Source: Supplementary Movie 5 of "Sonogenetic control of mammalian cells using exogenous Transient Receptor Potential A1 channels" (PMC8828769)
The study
The authors put candidate channel proteins, including human TRPA1 (hsTRPA1), into cultured mammalian cells and mouse neurons, deliver short 7 MHz ultrasound pulses, and test whether and how the cells respond.

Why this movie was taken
It is part of the tests of repeated stimulation in neurons. Mouse embryonic (E18) primary cortical neurons, 10-11 days in culture, were infected with AAV9 carrying the calcium sensor GCaMP6f, Cre, and Cre-dependent hsTRPA1. Ultrasound pulses (100 ms, 2.5 MPa, 7 MHz) come every 10 s from a transducer under the coverslip; the time of the first pulse is not stated and no pulse marker is described. Single panel, epifluorescence, 40x water-dipping objective; the methods give 16.6 frames per second for calcium imaging. The colour scale shows GCaMP6f signal (∆F/F): blue is low, red is high; higher signal means more intracellular calcium. The printed clock runs from 00:00 to 00:59 (seconds). Scale bar 20 µm.

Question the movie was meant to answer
Does calcium in these neurons change during a series of ultrasound pulses, in which cells, and how does the signal behave from one pulse to the next?

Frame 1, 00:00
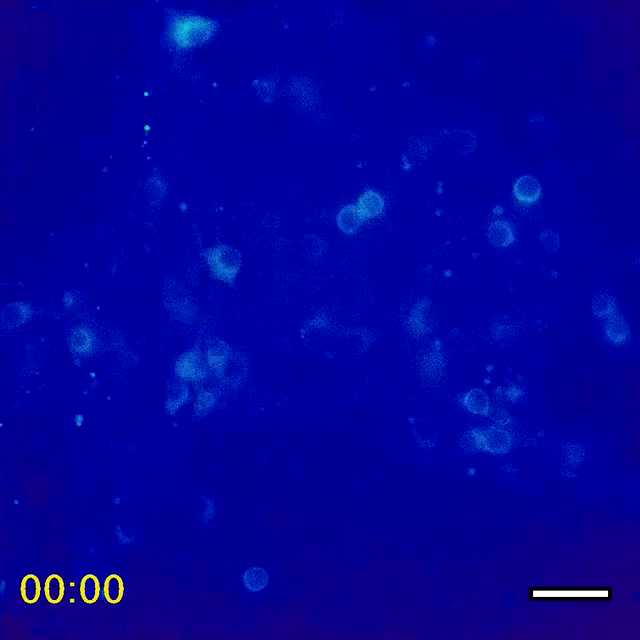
These cultured cortical neurons are mostly at rest, with cytosolic calcium low across the network. The somata, alone or in small clusters, give only a faint GCaMP6f signal, and their processes hardly show. Several have a brighter rim around a dimmer centre, as expected when the sensor fills the cytoplasm but is largely kept out of the nucleus. One soma at the edge of the field stands out; it may hold more calcium or simply more sensor, and a single frame cannot separate these. Some smooth, round bodies and small puncta could be stressed cells or debris rather than healthy neurons.

Resting neurons generally keep free calcium near 100 nM by pumping it out or into stores, so even brief channel opening produces a large rise. Human TRPA1, added here through Cre, is a calcium-permeable cation channel. If ultrasound opens it, calcium could enter directly, and the depolarisation could trigger spikes and recruit voltage-gated calcium channels; synapses could then spread activity to neighbours. Pulses every 10 s test whether neurons clear calcium and respond again, or whether responses fade, perhaps through TRPA1 desensitisation, or build up. No response is visible yet, and without a TRPA1-negative control this movie alone cannot assign one to the channel.

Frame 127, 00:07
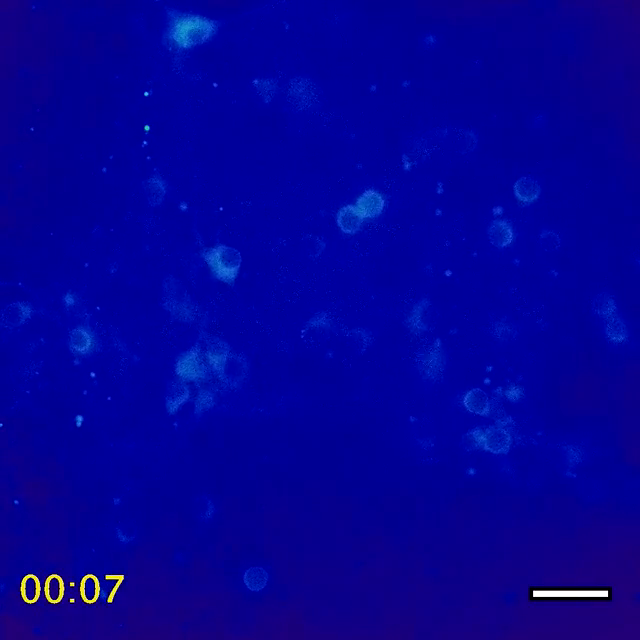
The network stays at rest, apart from one neuron that fires calcium transients on its own. A diffuse, probably out-of-focus soma in the upper part of the field brightens at about 00:00.5, faintly near 00:03, and most strongly between 00:04 and 00:05, each time with an abrupt rise and a decay over roughly half a second to a second. Rises this short fit a few spikes opening voltage-gated calcium channels, followed by extrusion and buffering; cultured cortical neurons often fire like this spontaneously. Its neighbours do not follow, so there is no sign of synaptic spread.

A round cell to the right also alternates between brighter and dimmer, perhaps from small calcium fluctuations.

Ultrasound would probably reach many cells at once, so repeated transients confined to one cell look like background activity rather than a pulse response. The bright soma at the field edge barely changes, which favours more sensor or a steadily raised calcium level over a passing transient.

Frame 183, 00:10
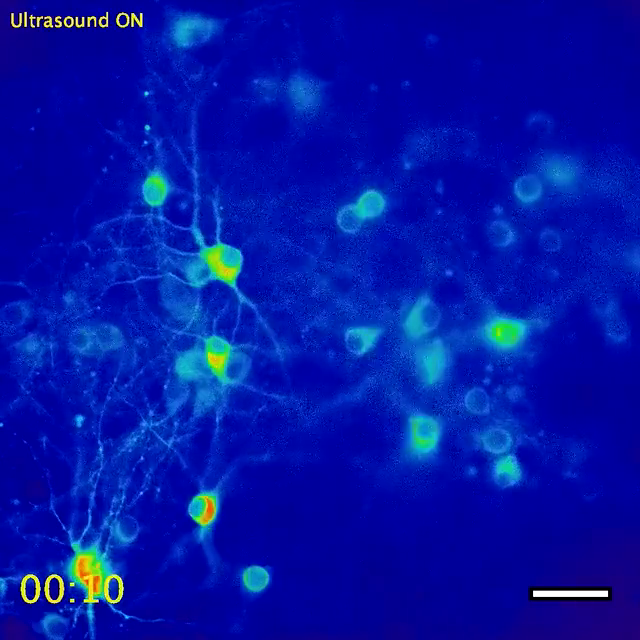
Many neurons across the network now raise their calcium together, right after the first marked ultrasound pulse. At the start of 00:10 "Ultrasound ON" is showing while GCaMP6f is still low; about half a second later, several somata that were barely visible are among the brightest, and their dendrites and fine processes light up along their length. A slight focus shift accompanies the pulse, but cannot explain so large a rise.

Calcium filling soma and arbor this fast fits depolarisation and spiking that open voltage-gated calcium channels, probably started by TRPA1 and perhaps spread by synapses; the onset is too fast here to separate these. The signal is strongest in cytoplasm beside the dimmer nuclei.

Responses are uneven: several round, rim-bright cells and the soma at the upper edge barely change, perhaps from little TRPA1 or poor health. The diffuse upper soma also flashed at 00:08, before the marker, so its 00:05 transient was probably spontaneous.

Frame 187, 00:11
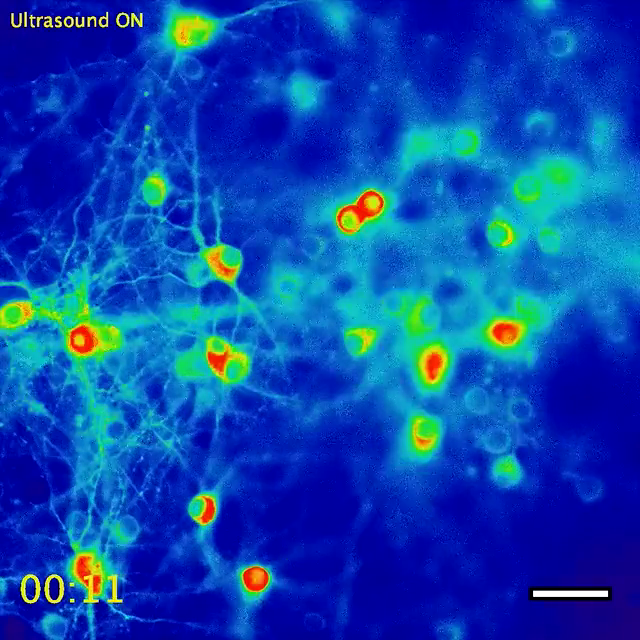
Calcium keeps rising and the response spreads to many more neurons, although a 100 ms pulse starting when the marker appeared should have ended well before this. Early responders gain little or approach the top of the GCaMP6f scale. A second group starts slowly, then climbs steeply: a neuron in the left-hand cluster, the paired round cells, an isolated round cell and the upper-edge soma. Dense neurites around the left cluster light up too, and the diffuse rise on the right probably comes from out-of-focus neurites and somata.

The late cells are scattered, with no clear advancing front. That fits early-firing neurons driving others through synapses, each adding voltage-gated calcium entry. Slower TRPA1 opening, which calcium itself can potentiate, or release from stores could also contribute.

The earlier note called several rim-bright cells and the upper-edge soma weak responders; many were simply late. A few rim-bright cells at the lower right still barely change.

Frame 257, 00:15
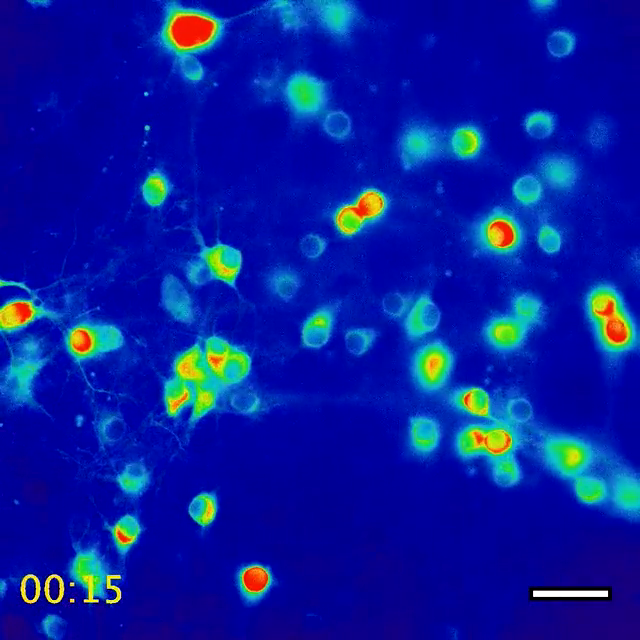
The network reaches its calcium peak around 00:12, about two seconds after the pulse, then switches from calcium entry to clearance, though one last group is still joining. By then most somata in the left cluster and centre are at the top of the GCaMP6f scale. The lower-right cells and the pair at the right edge fill only between late 00:11 and 00:13, along with the neurite bundle beside them. This late local recruitment, well after a 100 ms pulse, fits synaptic relay, though slow TRPA1 gating or store release remains possible. Most of the lower-right cells are therefore late rather than silent, and only one or two stay weak.

Neurites dim first and are almost dark by 00:15, while many somata remain high. Thin processes have much membrane per volume, so pumps and exchangers probably clear them faster. The upper-edge soma stays at the scale's limit, hiding any early decline. Calcium has therefore not fully recovered halfway to the next expected pulse.

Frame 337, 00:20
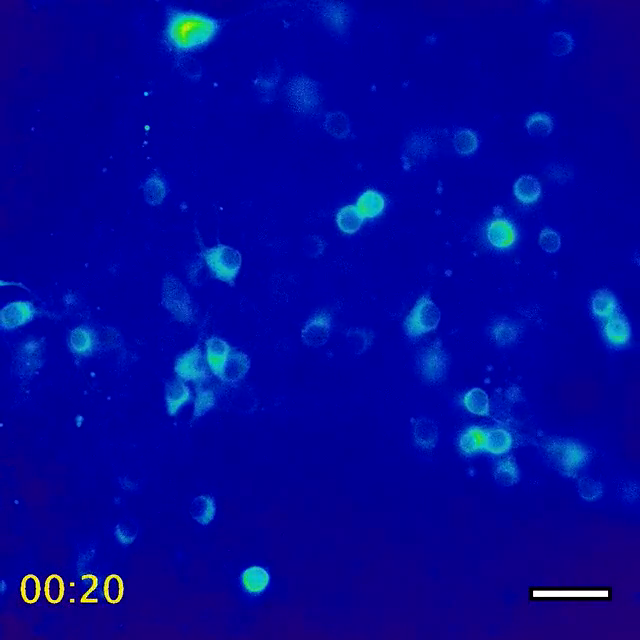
The neurons are now mainly clearing calcium, and by 00:20 most are close to rest as the next pulse falls due. GCaMP6f drops fastest from 00:15 to about 00:17, then more slowly, as expected when extrusion slows with falling calcium. Nearly all cells decline smoothly, so strong, synchronous firing has probably stopped. GCaMP6f itself switches off within a fraction of a second in other work, so this tail over several seconds mostly reflects calcium removal by pumps, exchangers, stores and mitochondria, perhaps with some lingering entry.

Recovery is uneven. The upper-edge soma leaves the scale's limit piece by piece between 00:15 and 00:18 and stays highest; several round cells, singly or in pairs, also lag, perhaps from larger loads or weaker clearance. Elsewhere, dim nuclei reappear inside brighter cytoplasm. The diffuse upper soma adds a few small, abrupt rises between 00:17 and 00:19 on top of its decline, so it has probably resumed its spontaneous firing.

No second response is visible yet, but some cells will meet the next pulse with residual calcium.

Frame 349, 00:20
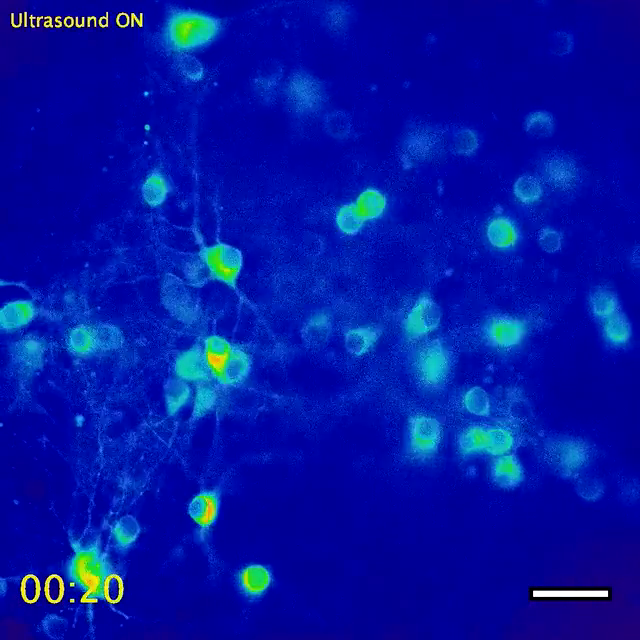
The second pulse drives calcium back up in many neurons, so ten seconds was enough for the network to become responsive again, even in cells still carrying residual calcium. The focus slips briefly as the marker appears, but calcium keeps climbing once sharpness returns, over roughly half a second. The lower-left neuron goes from almost invisible to one of the brightest, along with the crescent-shaped soma to its right and one cell in the left cluster, while dendrites and the fine neurite mesh fill again.

A second time-locked rise makes a chance network burst less likely. It also argues against complete, lasting TRPA1 desensitisation, though partial loss cannot be judged before the peak. Soma and neurites brighten nearly together, which fits spiking and voltage-gated entry, with direct TRPA1 influx and synaptic drive still inseparable.

Recruitment is again uneven: the right-edge pair and several round cells in the upper right have not risen, and a neighbour in the left cluster stays flat or is still clearing. They may join late, as others did after the first pulse.

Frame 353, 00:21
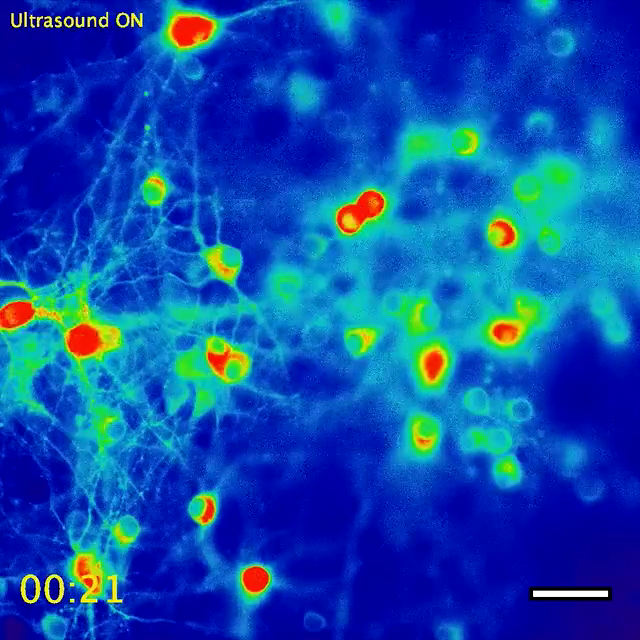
The second response now jumps to network scale: within about a tenth of a second, calcium rises steeply in scattered somata and the neurite mesh at once. The two neurons at the left edge, the paired round cells, the isolated lower cell and the upper-edge soma go from moderate GCaMP6f signal to the top of the scale. The early responders, such as the lower-left neuron and the crescent-shaped soma, gain much less.

This repeats the first pulse's order, with early cells followed by many of the same late cells. An abrupt, nearly synchronous second step with no visible front, hundreds of milliseconds after pulse onset, fits a synaptically driven burst: early cells, perhaps those with more TRPA1, probably recruit the rest, whose spikes open voltage-gated channels. Delayed TRPA1 opening is still possible, but would have to be well synchronised.

Several upper-right round cells that had seemed silent have now joined. The right-edge pair and most lower-right cells change little, as at this stage last time.

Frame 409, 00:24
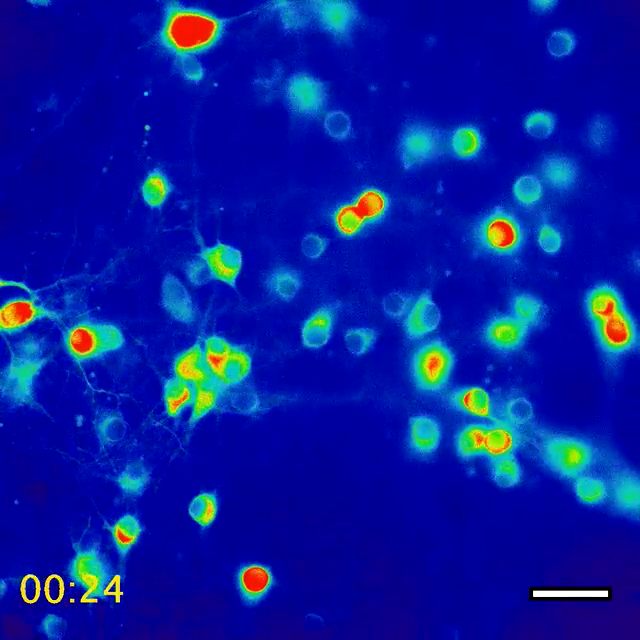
The network's second response peaks around 00:22, then turns to clearance, with the same local group joining last. The rest of the central cluster and the densest neurite mesh fill first. The right-edge pair is only partly raised at that point, but both its cells reach the top of the GCaMP6f scale about half a second later, together with most lower-right somata and the neurite bundle beside them.

That repeated delay suggests stable wiring, with synaptic relay into a local subnetwork, though consistently slower TRPA1 gating in those cells could look similar. One rim-bright lower-right cell again stays weak, perhaps poorly connected, low in TRPA1 or unhealthy.

By 00:24 neurites are nearly dark while many somata stay high, as after the first pulse. Several earlier responders have dropped well below the late pair. The response reaches the same cells as before, but it is slightly smaller: somata and neurites that stay below the scale's limit peak about 8% lower on the display scale than after the first pulse, and less of the culture reaches that limit. Calcium entry may have weakened a little, perhaps through partial TRPA1 desensitisation, synaptic depression or inactivated voltage-gated channels.

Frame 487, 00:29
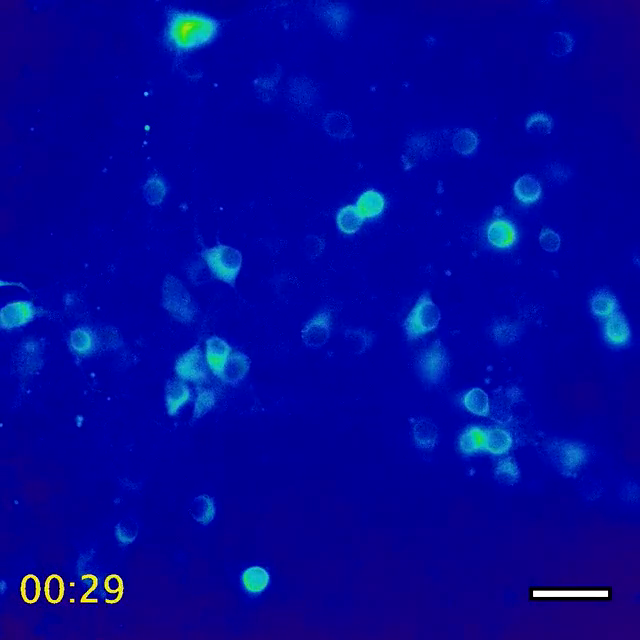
The network spends this interval clearing calcium without another burst, and by 00:29 most neurons are near rest just before the next pulse is due. GCaMP6f falls quickly until about 00:26, then more slowly, while the neurite mesh and nearly all dendrites fade out. This repeats the first recovery, so two large loads have not obviously exhausted pumps, exchangers or calcium buffering.

The laggards are largely the same: the upper-edge soma leaves the scale's limit only around 00:26 to 00:27 and stays highest, followed by the paired round cells, the isolated lower cell and a round cell in the upper right. Such consistency suggests a cell-specific property, such as load, clearance capacity or sensor amount.

On the right, a soma with a large dim nucleus declines only slowly, while its much brighter neighbour fades below it. That soma was almost dark before the first pulse, and its cytoplasm now settles well above that level, so it has probably not cleared its calcium fully; a high sensor baseline would have shown from the start.

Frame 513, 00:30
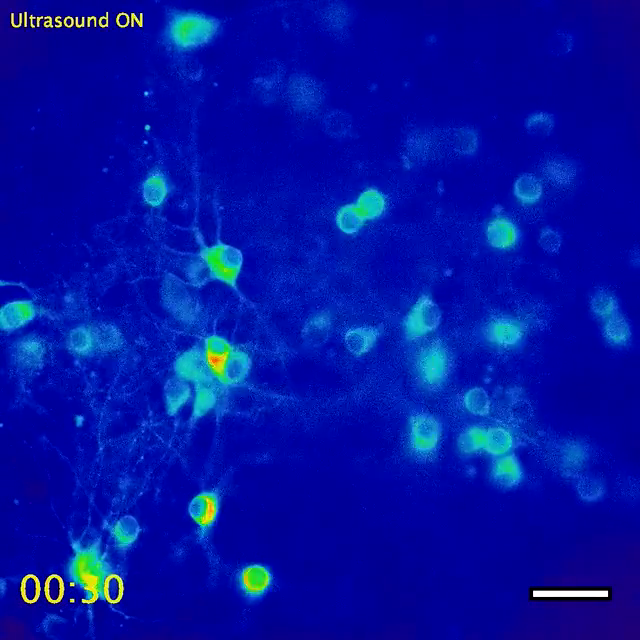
A third pulse again raises calcium in the network, and largely the same neurons lead: the lower-left neuron, the crescent-shaped soma and one cell in the left cluster. Their GCaMP6f signal is already climbing about a quarter of a second after the marker, once focus returns. Over the next quarter of a second they brighten steeply, along with the multipolar neuron above the cluster, the isolated lower cell, and their dendrites and neurite mesh.

Three responses led by much the same cells suggest a stable difference in TRPA1 level, excitability or connections, and argue further against complete, lasting desensitisation. Residual calcium does not predict who leads: the lower-left neuron starts almost dark, while the brighter upper-edge soma and paired round cells have not risen.

Several right-hand somata, including some in the lower-right group, are already moderately brighter, so part of that region can respond before the late phase. The right-edge pair still waits, which fits delayed synaptic recruitment or slower TRPA1 gating.

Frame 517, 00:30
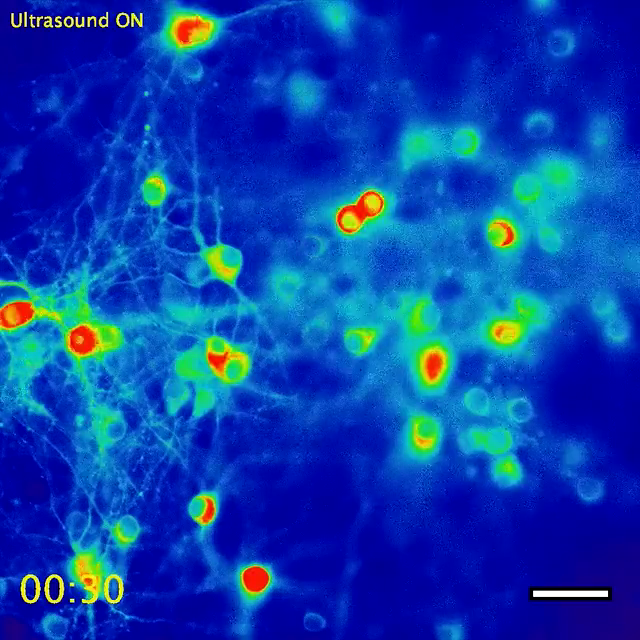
The third response now becomes a network-wide burst: within about a tenth of a second, calcium climbs gently, then jumps in scattered neurons together. The two left-edge neurons, the paired round cells, the isolated lower cell, the upper-edge soma and a central right-hand soma reach or approach the top of the GCaMP6f scale. The neurite mesh fills around the left-edge neurons, and a diffuse rise on the right probably reflects out-of-focus processes.

This acceleration, seen at the same stage after the second pulse, fits recurrent excitation crossing a threshold, with each spiking neuron recruiting others through synapses. Well-synchronised late TRPA1 opening is not excluded.

The early multipolar, lower-left and crescent-shaped neurons keep climbing, but without the jump their followers make: they gain about a fifth of the scale while a left-edge neuron goes from near rest to its limit. Their steadier rise fits calcium entry that began at the pulse and continues, with the burst adding less to cells that are already excited. The right-edge pair and most of the lower-right group have again not joined, keeping their usual delay.

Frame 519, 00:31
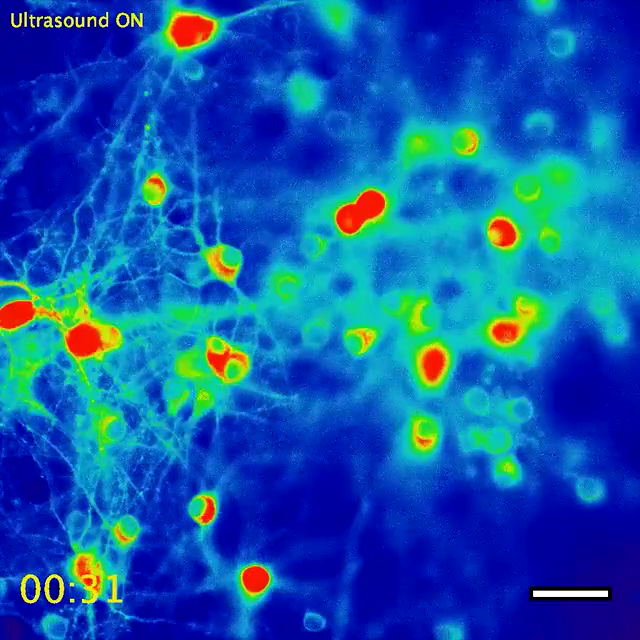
The burst is still building as calcium entry outpaces clearance, and the largest new recruitment is on the right. GCaMP6f rises across the diffuse neurite layer there and in the round upper-right somata embedded in it. A soma beside them, bright only along one edge before, is now nearly filled to the top of the scale. Round patches within this layer stay dark, probably cells lacking sensor or gaps, so the rise is not a uniform brightness shift. The paired round cells now saturate through their centres as well, which may be calcium reaching the nucleus or simply overlying cytoplasm.

A neurite bundle running from the left-edge neurons toward the centre also brightens, a possible route for synaptic drive, though no front travels along it. The multipolar and lower-left neurons climb by a further tenth of the scale within this single tenth of a second, so the leaders share in the burst as well as preceding it, perhaps because their followers now excite them in return. The right-edge pair and lower-right group barely change, still keeping their delay.

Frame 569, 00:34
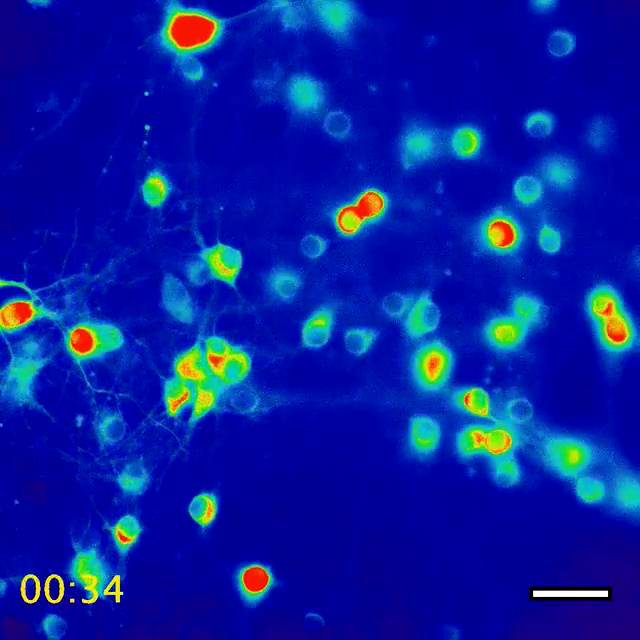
The third response completes with its usual late recruitment, then the network turns to calcium clearance. Within about half a second, the rest of the central-left cluster jumps to the top of the GCaMP6f scale, while the right-edge pair and one round lower-right soma climb steeply. The teardrop-shaped lower-right soma is still low then, and joins by about 00:32, so this group fires in steps. A band of neurites between the central cluster and the lower-right group also brightens. It could carry the relay, though no travelling signal shows direction, and slower TRPA1 gating remains possible. One lower-right cell stays weak for the third time.

Neurites dim from about 00:32 and are mostly dark by 00:34, while the late pair, paired round cells and upper-edge soma remain high. Early responders such as the lower-left neuron have fallen much further. The ultrasound marker stays on for over three seconds, so it labels the trial rather than the 100 ms pulse. The response still reaches the same cells, but its size keeps slipping: cells and neurites below the scale's limit peak about a tenth lower than after the first pulse, and fewer reach the limit.

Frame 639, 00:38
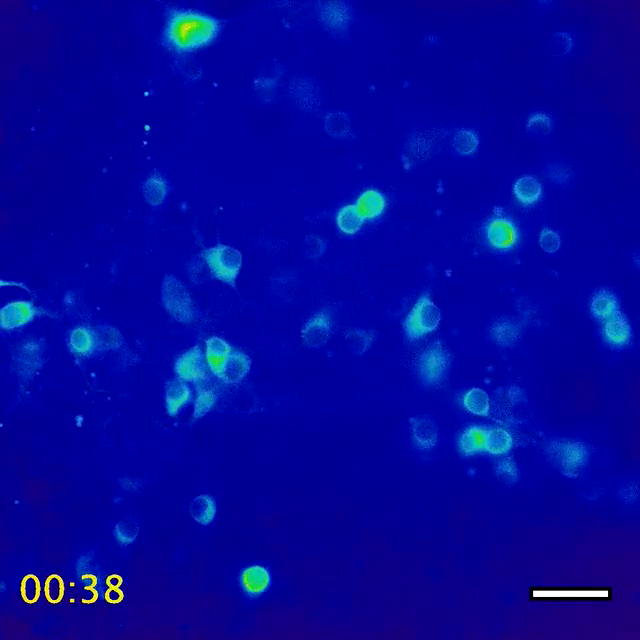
The neurons are clearing their third calcium load with no new burst, and by 00:38 most approach rest about two seconds before the next expected pulse. GCaMP6f falls quickly until about 00:36, then more slowly, again as expected when extrusion weakens with falling calcium. The last dendrites and the right-hand neurite band fade out, and dim nuclei reappear in many somata.

The right-edge pair, among the last to fire, now drops below the paired round cells and isolated lower cell, which fired earlier. Late recruitment and slow recovery are therefore separate traits: the first probably reflects wiring or TRPA1 gating, the second load, clearance or sensor level.

The upper-edge soma is fully below the scale's limit by the end of 00:36, about six and a half seconds after the pulse, against nearly eight after the first. Its load has therefore probably shrunk somewhat, even though saturation hides the peak itself. The right-hand soma with the large dim nucleus again declines slowly while its neighbour fades below it, which fits slow clearance.

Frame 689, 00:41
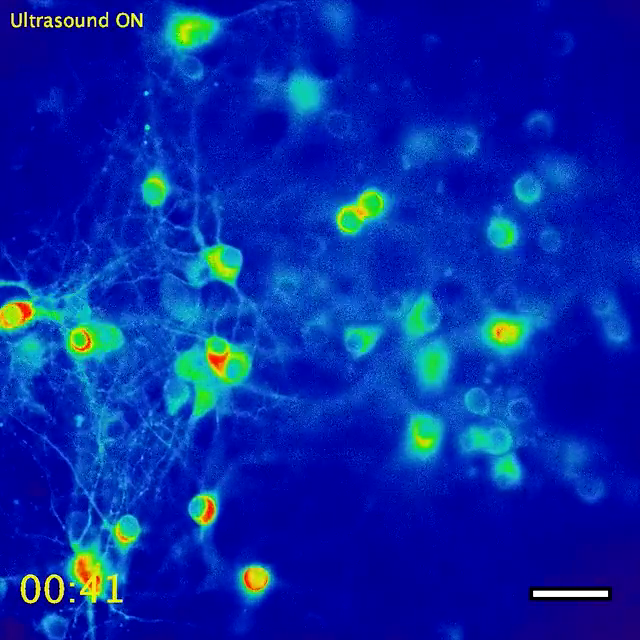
A fourth pulse re-excites the network after it finished clearing its third calcium load. GCaMP6f keeps falling until about 00:40, so residual calcium is at its lowest since the first pulse, and the first rise is already under way as the marker appears. The same leaders rise first: the lower-left neuron, the crescent-shaped soma, the multipolar neuron and one left-cluster cell, with faint neurites beside them. Within about half a second the left-edge neurons, paired round cells, isolated lower cell and a central right-hand soma climb steeply, and the neurite mesh fills.

This repeated two-step order fits directly excited leaders, perhaps richer in TRPA1, recruiting followers through synapses, although slower channel gating is still possible. A fourth response shows that the neurons remain excitable, though each peak so far has been slightly smaller than the one before.

The paired cells now brighten more at their rims than their centres, as expected if calcium enters the cytoplasm first and the nucleus lags or holds little sensor. The right-edge pair and the lowest left-cluster soma have not joined, and most of the lower-right group is only moderately raised.

